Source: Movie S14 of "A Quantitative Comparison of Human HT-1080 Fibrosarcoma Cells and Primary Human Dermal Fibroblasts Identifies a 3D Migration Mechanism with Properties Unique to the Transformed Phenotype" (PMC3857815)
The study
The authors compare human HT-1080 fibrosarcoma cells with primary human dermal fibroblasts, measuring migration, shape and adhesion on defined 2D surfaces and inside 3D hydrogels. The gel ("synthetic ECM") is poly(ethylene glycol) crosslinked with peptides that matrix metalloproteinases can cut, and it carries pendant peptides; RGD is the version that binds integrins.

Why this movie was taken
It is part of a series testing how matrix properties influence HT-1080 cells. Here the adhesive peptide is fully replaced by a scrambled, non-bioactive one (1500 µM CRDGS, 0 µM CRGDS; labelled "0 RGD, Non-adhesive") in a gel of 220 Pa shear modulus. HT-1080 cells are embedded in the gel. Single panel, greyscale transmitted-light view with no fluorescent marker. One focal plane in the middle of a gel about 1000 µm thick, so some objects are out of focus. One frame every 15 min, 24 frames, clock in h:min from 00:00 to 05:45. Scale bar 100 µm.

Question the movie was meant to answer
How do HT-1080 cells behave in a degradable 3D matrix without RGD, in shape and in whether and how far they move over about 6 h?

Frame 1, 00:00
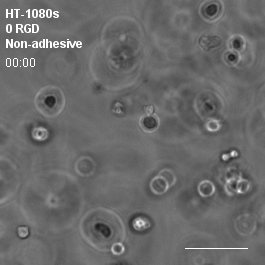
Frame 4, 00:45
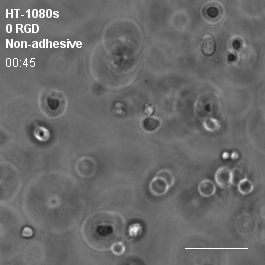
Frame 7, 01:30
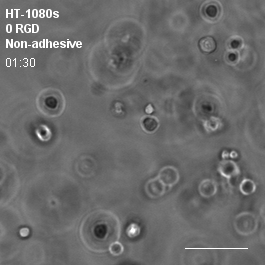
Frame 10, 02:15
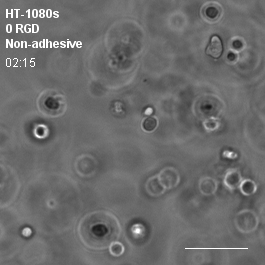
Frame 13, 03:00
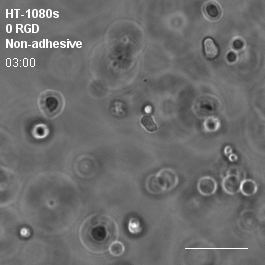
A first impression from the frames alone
A nearly rounded cell shuttles along one line with a steady period and no gain in distance. Seen: the cell body swings by about 6-7 µm along one line, with far turns near frames 4-5, 10-11 and 17-18 and a new outward swing at frames 23-24, so the spacing is about 1.6 h. Static round cells do not share the swing, which argues against stage motion. Established: non-adherent cells can show cortical actomyosin oscillations, but those described are usually much faster. Inference: a contractile rhythm may work against an elastic gel pocket or tether. The slow period could also be an alias: a regular oscillation of roughly 13 or 18 min sampled every 15 min would look the same. Either reading would mean a cell-autonomous oscillator that survives without RGD.

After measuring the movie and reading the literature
One non-migrating cancer cell shuttles in rhythm
One nearly round cancer cell, in a gel without the peptide it needs to grip, moved as a whole about 6-7 micrometres back and forth along one line, apparently every 100 minutes or so for almost six hours; no other tracked cell did this, and the cause was not tested.

First, what is missing. The rhythm is seen in one cell, in the only RGD-free movie available. There is no faster recording of it and no reporter, inhibitor or beads, so cause and dependence on RGD are untested.

In this gel the authors call HT-1080 cells non-motile because none travels beyond one cell length. One cell at the lower left fits that definition yet moves steadily. It is about 15 µm wide and shifts 6-7 µm along one nearly horizontal line and back. A sinusoid of 6.8 frames (102 min) explains 95% of its detrended motion; a second tracker agrees. Half-periods are 47-54 min, so the first reader's 1.6 h is slightly short. Random walks and shuffled steps give such a fit at p <= 2.5e-4, or about 0.03 after allowing for some 104 tracks. Both edges move together and width has no rhythm, so the body is translated. Background and debris do not share it.

It is 1 of 17 hand-picked objects, and 0 of 143 moving tracks in S1, S10 and S15, though those gels contain RGD and several tracks are poor.

A faster rhythm sampled every 15 min could look the same. With independent cycle jitter it would have to be precise to a few percent; at 10% it almost never fits. I hold a slow period at about 87%. Slow or fast, 3.4 visible cycles cannot separate a true oscillator from a lightly damped resonance.

My favoured cause, at about 50%, is alternating polarity or contractility in a confined cell. A slightly tapered trailing side that switches with direction supports it weakly. Against it, area, aspect ratio and brightness show no matching cycle, and ring asymmetry fits only loosely. Rocking or edge-on orbiting stays open: texture is suggestively but not significantly periodic. The first reader's elastic pocket or tether cannot be seen. The cell also brightens and widens slowly, so its focus or state changes.

The paper does not report it in the passages read; Figures 8 and S1, opened, omit 0 RGD. Other figures were not opened. The nearest paper I opened shows nocodazole-treated fibroblasts and cytoplasts moving back and forth in adhesive 3D matrix; zyxin-depleted HT-1080 cells shuttle on tracks (cited). What remains new is one intact, untreated, round cell doing so without added RGD. Many such cells, imaged every minute with beads, then blebbistatin, would decide.

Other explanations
1) Orbit or rocking rotation seen edge-on: about 20%. Texture self-similarity returns at lags 5-7 (0.52-0.55 against 0.39 at lag 3), but the formal test is not significant (null fractions 0.07-0.29). Halo radius R2 0.06; contrast R2 0.29 at 6.8 frames. Depth is uncalibrated, so it stays open.
2) Alias of a faster rhythm (17.6, 13.1 min or shorter): about 10%. In simulation a 17.6 min rhythm reaches R2 >=0.935 with probability 0.88 at 2% jitter, 0.61 at 3%, 0.19 at 5%, 0.003 at 10%; a 102 min rhythm with 0.945 at 5%, 0.62 at 10%, 0.22 at 20%. This assumes independent jitter per cycle; a precise fast clock is not excluded. S6 shows none, but in one RGD-bound cell.
3) Passive pulling by an unseen neighbour or tether: about 10%; a single focal plane cannot exclude it.
4) Chance excursion of confined diffusion or a damped noisy process: about 5%, after allowing for the number of tracks. AR(2) means a resonance cannot be told from an oscillator.
5) Stage, registration, focus or thermal cycle: about 1%; not shared by background or debris.
Remaining about 4%: none of these.

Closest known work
Nearest opened: PMC9395190 (Godeau 2022): 3T3 fibroblasts in cell-derived matrix. Same: forward-backward motion without travel in 3D (nocodazole-treated cells; cytoplasts reversing about every 36 min). Differs: adhesive fibrous matrix, drug or fragments, shorter reversal time (here about 51 min per direction). Left as new: an intact, untreated round cell in RGD-free gel, n=1.
PMC4380184 (Fraley 2012, not opened; described in PMC11062138): periodic motion of zyxin-depleted HT-1080 cells on 1D fibres and stripes. Same cell line and class of behaviour; differs in knockdown and adhesive tracks.
PMC11062138 (review, opened): oscillatory and quasi-periodic motion on 1D lanes.
PMC9090490 (opened): T-cell shape oscillation, about 100 s, in 3D; shape, not shuttling.
PMC4671067 (opened): related PEG gels; no match for RDG, non-adhesive or oscillat*.

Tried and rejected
Whole-frame phase correlation locked on burned-in text; replaced by patch matching (a check failed with an error). Fixed templates of neighbours jumped between objects; replaced by centroids, some of which still jump. Intensity, ring darkness, area and aspect ratio: no rhythm matching the motion. Periodic texture: suggestive, failed its test. Period-4 hits are the clock digits. Fast rhythm in S6: not found.

